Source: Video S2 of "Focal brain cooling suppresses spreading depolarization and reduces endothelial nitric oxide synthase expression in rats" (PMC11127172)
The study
The authors perfuse warm or cold saline over the cortex of one hemisphere in urethane-anaesthetised adult male Sprague-Dawley rats, put potassium chloride on the brain to trigger spreading depolarization, and record brain temperature, electrocorticogram and cerebral blood flow together.

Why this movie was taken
The text cites it for the cooling group, in which the brain surface is brought to about 15°C before KCl; Movie 1 is cited for KCl responses in general. It is a two-dimensional laser speckle flow map of a cranial window, recorded at 1 Hz. Colour shows blood flow in arbitrary units; no scale is printed, but warmer colours presumably mean higher flow. A cotton ball with 1 M KCl sits in a separate burr hole behind the window. Thin dark blue lines are artifacts of the thermocouples and electrodes. Single panel; no clock or scale bar. The orientation, the time per movie frame and the part of the protocol shown are not stated.

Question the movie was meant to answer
How does blood flow over the cortical surface behave, in space and time, when KCl is applied to a cooled brain?

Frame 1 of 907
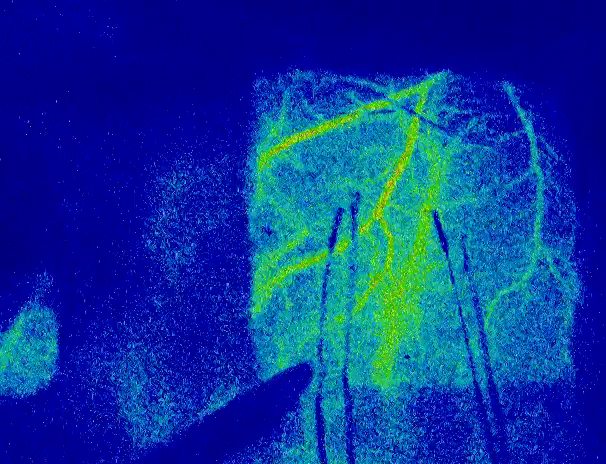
This is living rat cortex, supplied by pial arteries that branch over its surface and dive in as penetrating arterioles to feed capillaries around neurons and astrocytes, with veins draining back to the surface. Vascular smooth muscle normally matches flow to neural activity. Concentrated KCl raises extracellular potassium enough to depolarise neurons and glia together; their released potassium and glutamate recruit neighbours, so in other studies the depolarisation crosses grey matter at a few millimetres per minute. Na⁺/K⁺ pumps then restore the gradients at high energy cost, and in healthy cortex flow usually surges, then falls below baseline for a long time. The experiment asks how this response behaves when cold slows pumps, channels, metabolism and vessel tone.

At this moment the cortex is perfused: the large pial vessels carry the fastest flow, and the tissue between them gives a lower, grainy signal from smaller vessels. Flow is uneven, weaker along one side of the window, where even the large branching vessel is slower than those in the centre. No sharp travelling front is evident, though one frame cannot rule out a wave. The separate patch outside the window may be the KCl burr hole. Whether cooling or KCl has begun cannot be told from this frame.

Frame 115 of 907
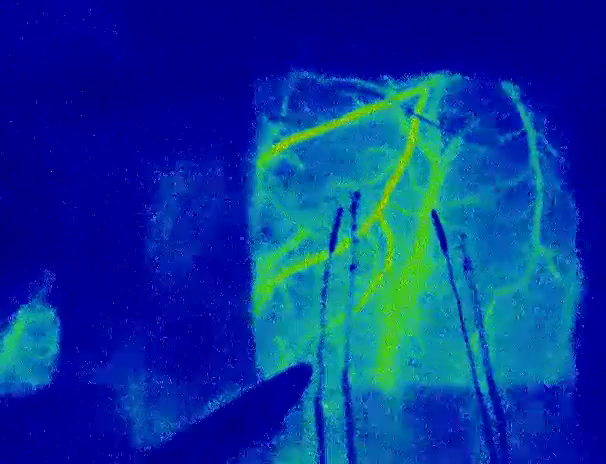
The cortex stays perfused over this interval, with no wave of raised or lowered flow crossing the window. The same pial vessels stay the fastest channels and the vessel along the weaker side remains slow, but the central tissue drifts down. Its speckle signal falls by about 15 percent, and by about a third along the edge near the arterial convergence, while tissue in the far corner beyond the slow vessel does not fall. The central arteries lose a little too. Cooling could raise arteriolar tone or slow metabolism enough to produce such a drift, and so could a small fall in blood pressure; neither can be established here.

Near frame 93 the presumed KCl patch briefly enlarges and then returns, as though fluid or cotton was touched there. That could be KCl being applied or renewed, so I cannot assume that the source is still untouched. If it was applied then, the depolarisation has not yet reached the window or has not started. The smoother tissue is mostly video compression, not a change in capillary flow.

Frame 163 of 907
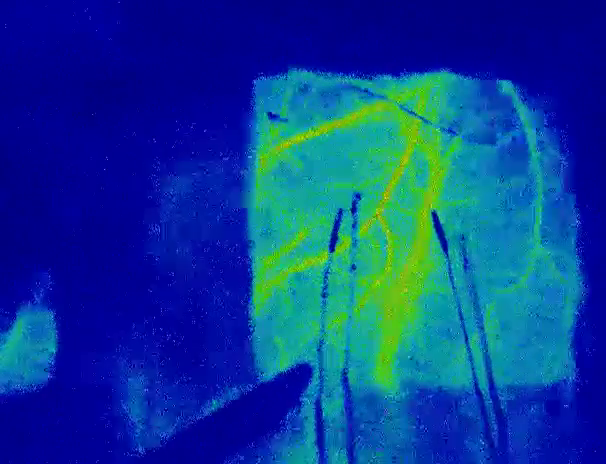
Flow in the cortical tissue is now rising, late in this interval. The parenchyma between the pial vessels stays near its earlier level at first, then climbs broadly in the centre and on the side away from the slow vessel. The broad central trunk, perhaps a vein, also gains signal, as expected if more blood is draining through the capillary bed. The slow side gains less, and one corner there stays low.

This could be early hyperaemia, with arterioles dilating after a depolarisation, but no clear front marks its path. At one second per frame, the main rise takes roughly 15 seconds, in which a typical wave would travel about a millimetre, and a cold one probably less. A rise in blood pressure is therefore a serious alternative. So is moving saline over the cortex, which would raise the speckle signal and blur small vessels, as seen here. The steady patch outside the window argues against a whole-image brightness change.

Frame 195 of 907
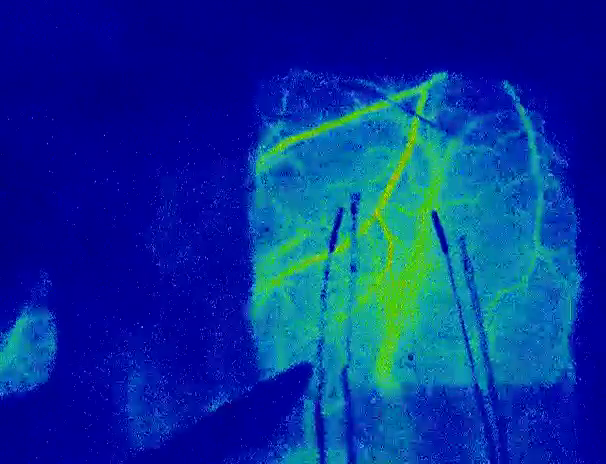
The cortex completes a surge of tissue hyperaemia and then loses it. Central tissue, arteries and the probable vein keep gaining flow to a peak near frame 171; the central tissue signal is then about 70 percent above its level at frame 115. The upper tissue beside the slow vessel also rises, two or so frames later. Flow then falls first along the window edge where the arteries converge, and in the central tissue about 15 to 20 frames after that. By frame 195 the centre has only returned to its earlier level, while much of the tissue beyond the vein is still at or above it. The thin branching vessels, probably arteries, remain fast and look narrower, though less surrounding signal would also sharpen them.

The arterioles have probably dilated and are now regaining tone. A short surge with a spatially graded end fits the hyperaemia that accompanies a depolarisation in other studies, and the gradient makes blood pressure alone less likely. But the rise was almost simultaneous across the centre, so moving saline or a pressure change remains possible.

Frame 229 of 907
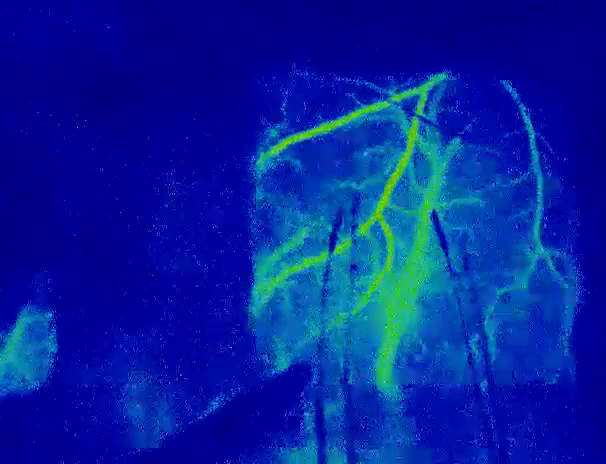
The cortex now falls well below its earlier perfusion. By frame 229 the central tissue signal is about a third of its level at frame 115, and the far corner beyond the slow vessel has lost even more, after holding on until about frame 200. Tissue along the edge where the arteries converge is very low, while the lower flank nearest the presumed KCl hole keeps most of its signal. The probable vein fades along its length, as expected if the capillary bed passes less blood. The probable arteries lose about a quarter of their signal but stay continuous, so supply is reduced rather than stopped.

This low phase follows the surge near frame 171, and no comparable dip preceded it. That order fits the oligaemia that follows a depolarisation. In young rats a first wave widened pial arterioles and raised flow to about 209 percent, then narrowed them and left flow near 65 percent of baseline [PMC6856663]. Constriction of penetrating arterioles would explain why tissue loses proportionally more than arteries. Cold itself, lower blood pressure or thinner saline could deepen the fall, and no electrical trace confirms a wave.

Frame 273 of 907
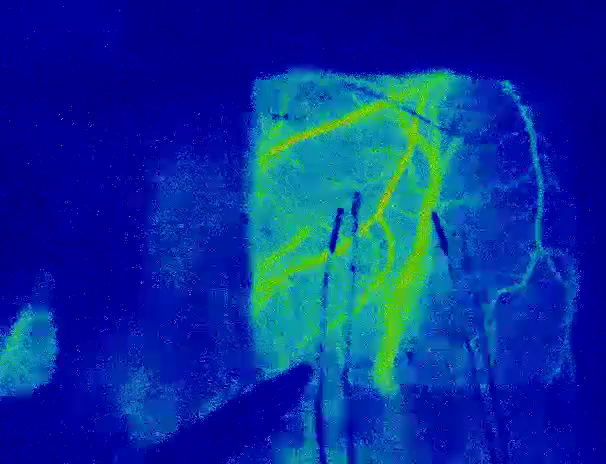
The cortex switches from low flow to strong hyperaemia, and the change enters from one side. Perfusion stays low to about frame 245. Tissue on the flank facing the presumed KCl hole then recovers first, by about frames 250 to 260; the tissue between the central arteries passes the midpoint of its rise near frame 263, the edge by the arterial convergence near 267 to 271, and tissue just beyond the probable vein near 271. Tissue toward the slow vessel stays at its lowest level. The arteries regain fast flow and the vein fills along its length, as expected if dilating arterioles send more blood through the capillary bed.

A surge spreading away from the burr hole, on top of an existing low phase, fits a second depolarisation: in rats recurrent waves still dilate pial arterioles and raise flow while the oligaemia after the first persists [PMC6856663]. The delay between neighbouring territories makes blood pressure or uniform saline flow poor explanations for this surge. The border is still diffuse, and without electrical recordings depolarisation remains an inference.

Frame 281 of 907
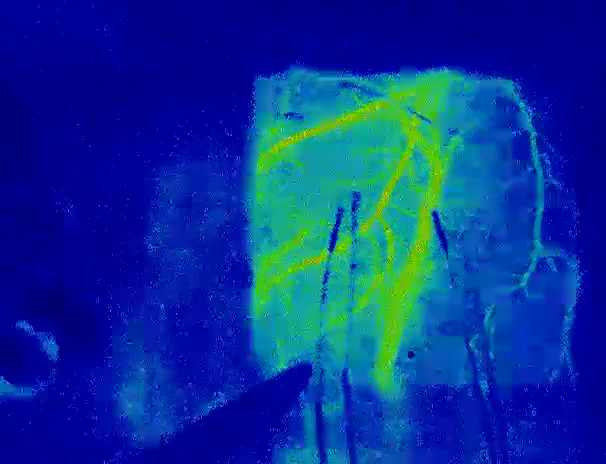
Raised perfusion now extends past the probable vein into the slow territory. Tissue between that vein and the slow vessel gains signal, most clearly next to the vein and in its upper part, while the far lower corner stays low. Central tissue and the vein stay high or gain slightly, so more arteriolar beds are probably relaxing in sequence as the surge moves away from the flank facing the KCl hole. Fine branches on the slow side blur as their background rises, so moving saline could contribute.

The presumed KCl burr hole also changes. Its bright patch enlarges briefly at frame 277, as it did near frame 93, then is largely dark at frame 281, leaving a thin rim. That is too abrupt and local for a vascular response; the cotton ball was probably wetted, moved or replaced. Because a similar disturbance came before the first surge, this could well be renewal of a source already in place. The present surge began before it and cannot be its result. Neither handling shows what was applied.

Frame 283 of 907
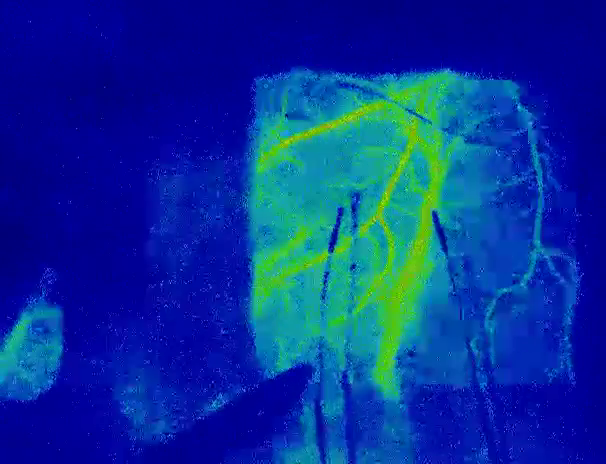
The cortex under the window stays hyperaemic, with the central tissue, arteries and probable vein all keeping fast flow, so whatever relaxed the arterioles still holds over these two frames. On the slow side, fine branches running toward the slow vessel become distinct again. Vessels cannot rebuild that quickly, so the blurring I noted at frame 281 was probably fluid or motion over the cortex. The tissue there nevertheless keeps the signal it had gained, which supports a real spread of hyperaemia past the vein.

The main change is at the presumed KCl burr hole, which goes from nearly dark to a broad bright patch. Something opaque probably moved away, exposing wet cotton, moving fluid or perfused cortex; the signal cannot separate these. This supports handling of the KCl source, but not whether it was being placed, renewed or removed. If KCl was applied now, the hyperaemia already under way cannot be its result, because a depolarisation would need much longer to reach the window.

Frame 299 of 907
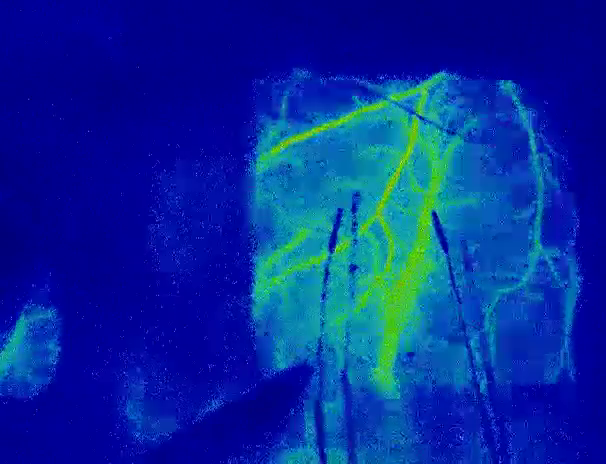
The central cortex is losing its hyperaemia while the territory beyond the probable vein gains it. Tissue flow peaks near frames 277 to 281 and falls most along the edge where the arteries converge, with the flank and centre down by roughly a quarter. At the same time tissue between the probable vein and the slow vessel gains about a third, although the far lower corner has barely begun to rise. The arteries lose some of their fastest flow but stay continuous. The probable vein weakens near the convergence yet keeps fast flow downstream, as expected if the bed it drains there now delivers less while a neighbouring bed delivers more.

Central arterioles are probably regaining tone as those farther from the KCl hole relax. Opposite changes on the two sides of the vein fit a response moving across the cortex and do not fit a pressure change or saline acting on the whole window. This surge began before the burr hole was disturbed around frame 281, so a wave triggered by that handling cannot be its cause.

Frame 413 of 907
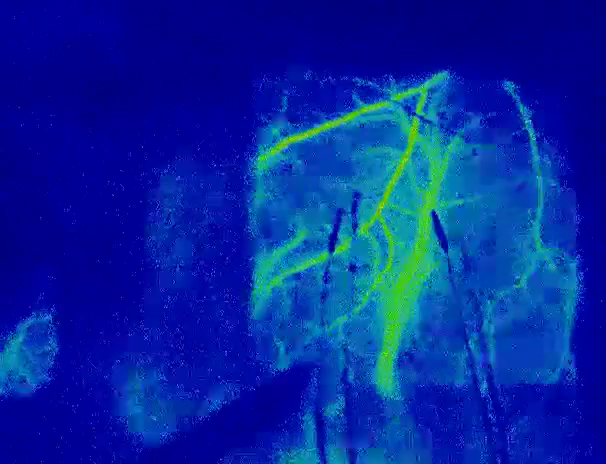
The cortex finishes one travelling surge and begins the next. As the centre sinks to a trough around frames 335 to 345, the surge reaches the far corner beyond the slow vessel, peaking near frame 331, about 50 frames after the centre, before fading there by frame 363. A third surge then enters from the flank facing the presumed KCl hole: the centre passes the midpoint of its rise near frame 359, tissue beside the vein near 367 and upper tissue beyond it from about 373. Central flow peaks near frame 377. By frame 413 the centre has dimmed again, the lower flank is at its lowest, and tissue between the vein and the slow vessel stays raised.

Surges near frames 171, 279 and 377, each followed by low flow, suggest recurrent depolarisations, each with brief arteriolar dilation before constriction returns; sustained KCl triggers such series in other studies. The delayed far response makes pressure or pulsed saline poor explanations. One cycle per 100 seconds would be fast for KCl waves, especially in cold cortex, so each movie frame probably spans more than one second, which weakens my earlier timing arguments.

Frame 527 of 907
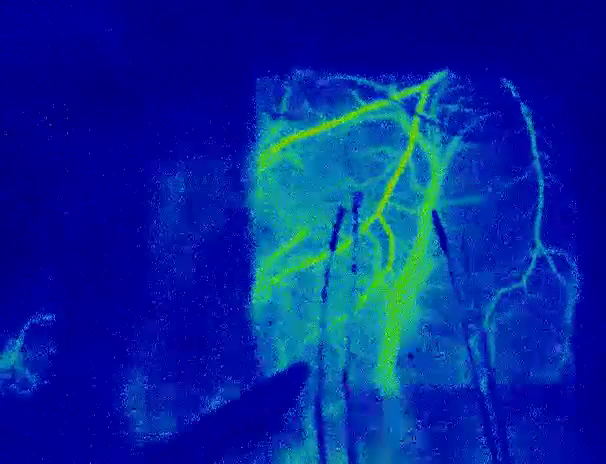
The third surge completes its passage and the centre then recovers slowly from its low phase. The far corner beyond the slow vessel peaks near frame 429, about 50 frames after the centre, while central tissue is still low. That territory then dims from the slow vessel back toward the probable vein, and most of it is low by about frame 480.

Perfusion meanwhile returns to the centre from the flank facing the presumed KCl hole: the lower flank rises first, near frame 441, the rest of the flank near 469 and the tissue between the arteries near 481. The flank reaches a modest maximum near frame 507, and the arteries gain flow with it. This rise takes two to three times as long as the earlier surges, and it hardly touches the arterial convergence or the tissue beyond the vein. Arterioles could simply be recovering from the preceding oligaemia. Alternatively a weak depolarisation may have started near the burr hole and stopped, which would explain the origin and why no far surge follows by frame 527. The movie cannot separate these.

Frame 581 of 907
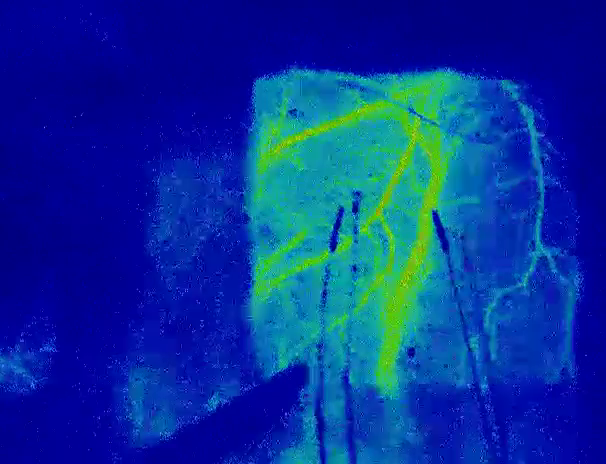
The cortex enters a fourth surge, which fills the tissue around the arterial convergence that was still underperfused at frame 527. For about 35 frames flow changes little, with the flank dimming slightly. Then central tissue, arteries and probable vein gain flow together. The upper flank and the strip by the converging arteries lead, with a midpoint near frames 565 to 567; the centre follows near 573, and tissue just beyond the vein is rising by frame 581. The convergence strip starts lowest and so brightens most. Arterioles have probably relaxed over the central territory, and the vein speeds up along its length as it collects from this larger perfused bed.

The rise is far quicker than the slow filling before it and appears on tissue already partly perfused, so it looks like a separate response rather than the end of that filling. Another recurrent depolarisation fits best. The leads within the centre are only a few frames, so direction there is weakly marked. Farther beyond the vein tissue is still low. Fine vessels at the convergence blur as the signal rises, so faster saline may contribute there.

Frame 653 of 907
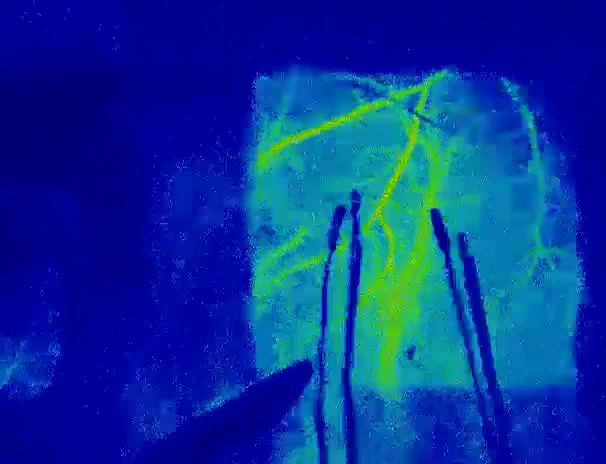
The fourth surge peaks in the centre near frame 587 and then sweeps through the territory beyond the probable vein, as the recovery at frame 581 hinted. Tissue in the upper part beside the slow vessel flares first, near frame 595, and soon fades. Raised flow then works down toward the far lower corner, which passes the midpoint of its rise near frame 613 and is highest near 639, again about 50 frames after the centre. Arterioles there are probably dilating in turn after the preceding low phase. Meanwhile tissue at the arterial convergence loses most of its gain, the centre only part, and the arteries stay fast. The downstream vein keeps strong flow, perhaps because the newly perfused bed drains into it.

This curved, delayed sequence supports a response crossing the cortex from the flank facing the KCl hole. Without a scale or frame time its speed stays unknown.

The final frames need caution: at frame 653 the probe shadows abruptly widen, the slow vessel's lower branches vanish into the background and the signal beside the window drops. Saline or optics explain this better than vessel closure, and the far rise had already occurred.

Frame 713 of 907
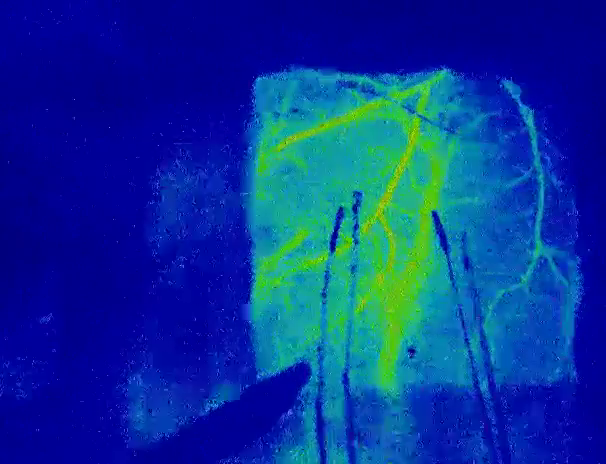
The far territory dims and a fifth surge then begins in the centre. Tissue toward the slow vessel loses much of its gain between about frames 655 and 673, while tissue next to the probable vein stays perfused. Central tissue is level until about frame 690, then climbs: the lower flank nearest the presumed KCl hole passes the midpoint of its rise first, near frame 700, and the flank, centre and vein near 710. By frame 713 central flow is clearly raised and still increasing, and the arteries gain too, consistent with relaxing arterioles sending more blood through the central bed. The far tissue has not yet responded.

The far dimming is probably the previous hyperaemia fading. The central rise looks like another response in the recurrent series, although the centre had almost no low phase before it. Arterioles there may no longer have been strongly constricted when the new dilation started; a vasomotor or pressure rise is also possible, and no sharp front is visible.

The probe shadows narrow by frame 663 and the slow vessel's branches reappear, supporting an optical or fluid cause for their earlier loss.

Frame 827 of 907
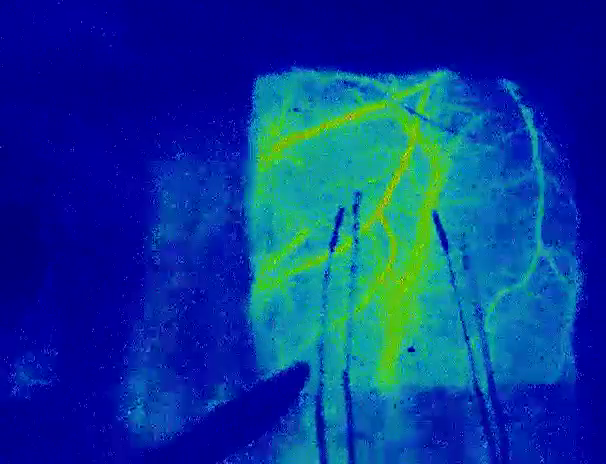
The cortex carries the fifth surge across the window and then starts to rise again. Central hyperaemia peaks near frame 729, as high as the first surge, and includes the arterial convergence and the probable vein. Upper tissue beside the slow vessel follows near frame 741, tissue between the vein and that vessel near 767, and the far lower corner last, around 790. This repeats the centre-first order of the earlier surges and supports a response crossing the cortex away from the flank facing the presumed KCl hole, though the border is still diffuse.

No deep low phase returns to the centre: it falls only to a level above that at frame 115. The dilation is therefore as strong as before, while the constriction that followed earlier surges has weakened. Warming, waning vasoconstrictor signals or altered depolarisations could do this, and none is measured. From about frame 815 the upper flank, then the centre, arteries and vein, gain flow again. By frame 827 this is probably the start of another surge, but pressure or vasomotion cannot be excluded yet.

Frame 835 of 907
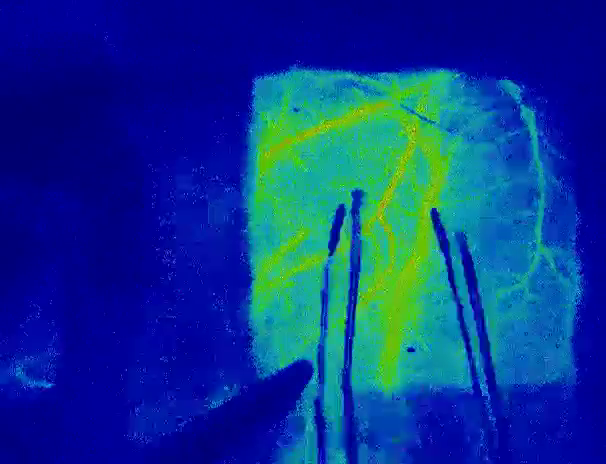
The cortex is in the steep part of a sixth surge. Central tissue signal climbs by about a fifth in these eight frames and passes every earlier peak in the centre; the arteries, the probable vein and the tissue at the arterial convergence rise with it. Tissue beyond the vein has only begun to gain. Arterioles are probably dilating over the whole central territory and, since this follows raised rather than depressed flow, they evidently still had reserve to dilate.

At frame 835 the probe shadows widen, one lower branch of the slow vessel fades into the tissue and the faint signal beside the window drops, the same combination as around frame 653. Vessels would not do all this together so quickly, so saline depth or focus probably shifted. It cannot account for the surge, because most of the central rise had occurred by frame 833, before the shadows widened. The signal beside the window falls while the adjoining cortex rises, so it probably depends partly on surface fluid or optics and is poor evidence for blood flow.

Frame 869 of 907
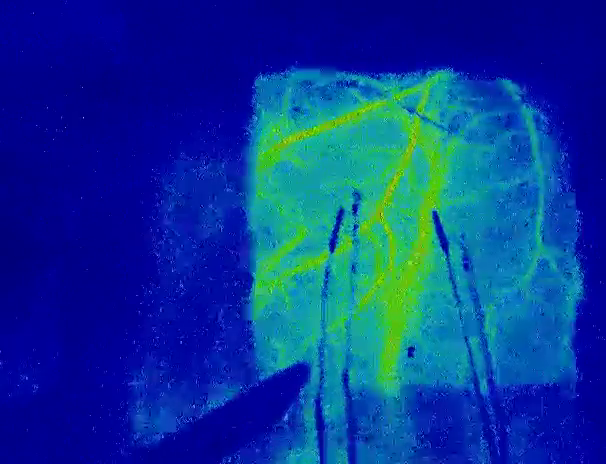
The sixth surge reaches its peak and fades, passing beyond the probable vein on the way. Central tissue, arteries and vein are highest near frame 845, the strongest central hyperaemia in the movie so far. Upper tissue beside the slow vessel follows near frames 851 to 857, roughly doubling its signal, while the far lower corner hardly changes. Central flow then falls to about halfway down by frame 865 and is still above its pre-surge level at frame 869. The arteries stay continuous and the vein weakens only modestly, so arterioles are probably regaining tone rather than supply failing.

The rise outlasts the optical disturbance at frame 835, which has cleared by frame 837, so it is real hyperaemia. The short delay beyond the vein repeats the earlier centre-first order, making another recurrent depolarisation the best explanation, though pressure or vasomotion cannot be ruled out without traces. The unresponsive far corner, already well perfused, may have had little to gain or may not have been invaded. The presumed KCl hole, mostly dark for a long time, loses a small bright remnant around frame 860; cotton drying or moving could cause this.

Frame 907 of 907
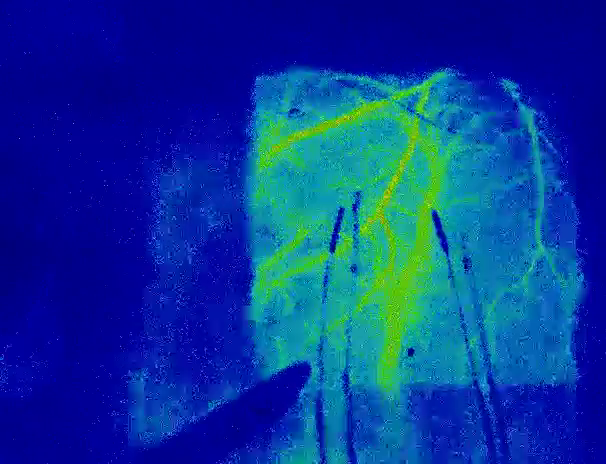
The cortex ends the movie in a stable, moderately perfused state. Central tissue loses a little more signal until about frame 885, finishing the decline of the sixth surge, and then changes no more than the flicker between frames. The arteries and probable vein stay fast and continuous, and tissue beyond the vein is near its earlier level, except that its upper part has fallen back. Arteriolar tone has probably levelled off. No low phase has followed by the end, although a slow one could still come; the brief graininess around frame 901 is video encoding rather than capillary flow.

Across the movie the cortex showed six surges, near frames 171, 279, 377, 587, 729 and 847. The first three were followed by deep falls; the later ones were not, yet the last two were the equal of the first or stronger, and the centre ends above its starting level. From the second onward, flow rose first on the flank facing the presumed KCl hole or elsewhere in the centre, then beyond the vein. Recurrent depolarisations, each with hyperaemia and a fading tendency to later constriction, are my best guess, but electrical, temperature and pressure traces are absent.

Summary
Pial arteries feed penetrating arterioles and capillaries, and surface veins collect the outflow. KCl can depolarise neurons and glia together; the released potassium and glutamate recruit neighbours, while vessels dilate or constrict. Laser speckle reports only the flow, here as relative signal.

Central tissue drifted down slightly to frame 115, and the presumed KCl hole was briefly disturbed near frame 93. Central flow then surged six times, near frames 171, 279, 377, 587, 729 and 847, with a slower partial rise on the flank near 507. After each of the first three surges central tissue fell to roughly a third of its level at frame 115; after the last three it stayed at or above that level, and the sixth peak was the highest. From the second surge on, flow rose first on the flank facing the KCl hole or elsewhere in the centre, then beyond the probable vein; in surges two to four the far corner peaked about 50 frames after the centre. The large arteries stayed perfused. Recurrent depolarisations with hyperaemia followed by oligaemia are my best guess. At one frame per second the movie lasts about 15 minutes, but surges every 100 frames suggest each frame spans longer.

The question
The movie answers this largely for flow, not for cause. Flow does not simply rise once: it surges repeatedly, initially falling far below the earlier level between surges and later not. In rats a first depolarisation likewise gives hyperaemia and then oligaemia, and later ones still give hyperaemia [PMC6856663]. In space the surges spread away from the KCl side, diffusely, and reach the far corner late or not clearly (first and sixth). Movie 1 shows the same order, with clearer fronts and about 20 surges, roughly 42 frames apart. If the two movies share a frame interval, this cortex surged less than half as often and its responses spread more slowly, as cold might cause; but these are single recordings and neither temperature nor frame time is shown. No scale gives a speed, and there is no electrocorticogram.

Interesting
First, tissue lost proportionally more signal than the pial arteries (frame 229), and the vein kept strong flow when central tissue was low again (413). Resistance may rise mainly in penetrating arterioles, while the vein drains better-perfused neighbouring beds. I am moderately sure of the pattern, less of the cause, since saline also alters tissue signal. Two-photon diameter and red-cell velocity measurements would test this.

Second, territories either side of the vein were often out of phase (frames 331 and 429). A delay of about half a cycle explains this. The far corner lagged much more than the upper tissue beyond the vein, so the wave may curve or slow in recovering tissue; KCl waves do propagate unevenly [PMC7393358]. Separate arterial supplies are an alternative. Local potassium or voltage imaging with arterial mapping would decide.

Third, the deep low phases disappeared while the surges did not weaken, and the centre ended above its starting level. Vessels therefore kept their ability to dilate; what faded was the constriction between surges. Warming or waning vasoconstrictor signals could explain it. I am fairly sure of the trend and unsure of the reason; DC potential, temperature and blood pressure recorded together, with a vasoconstrictor blocker, would help.

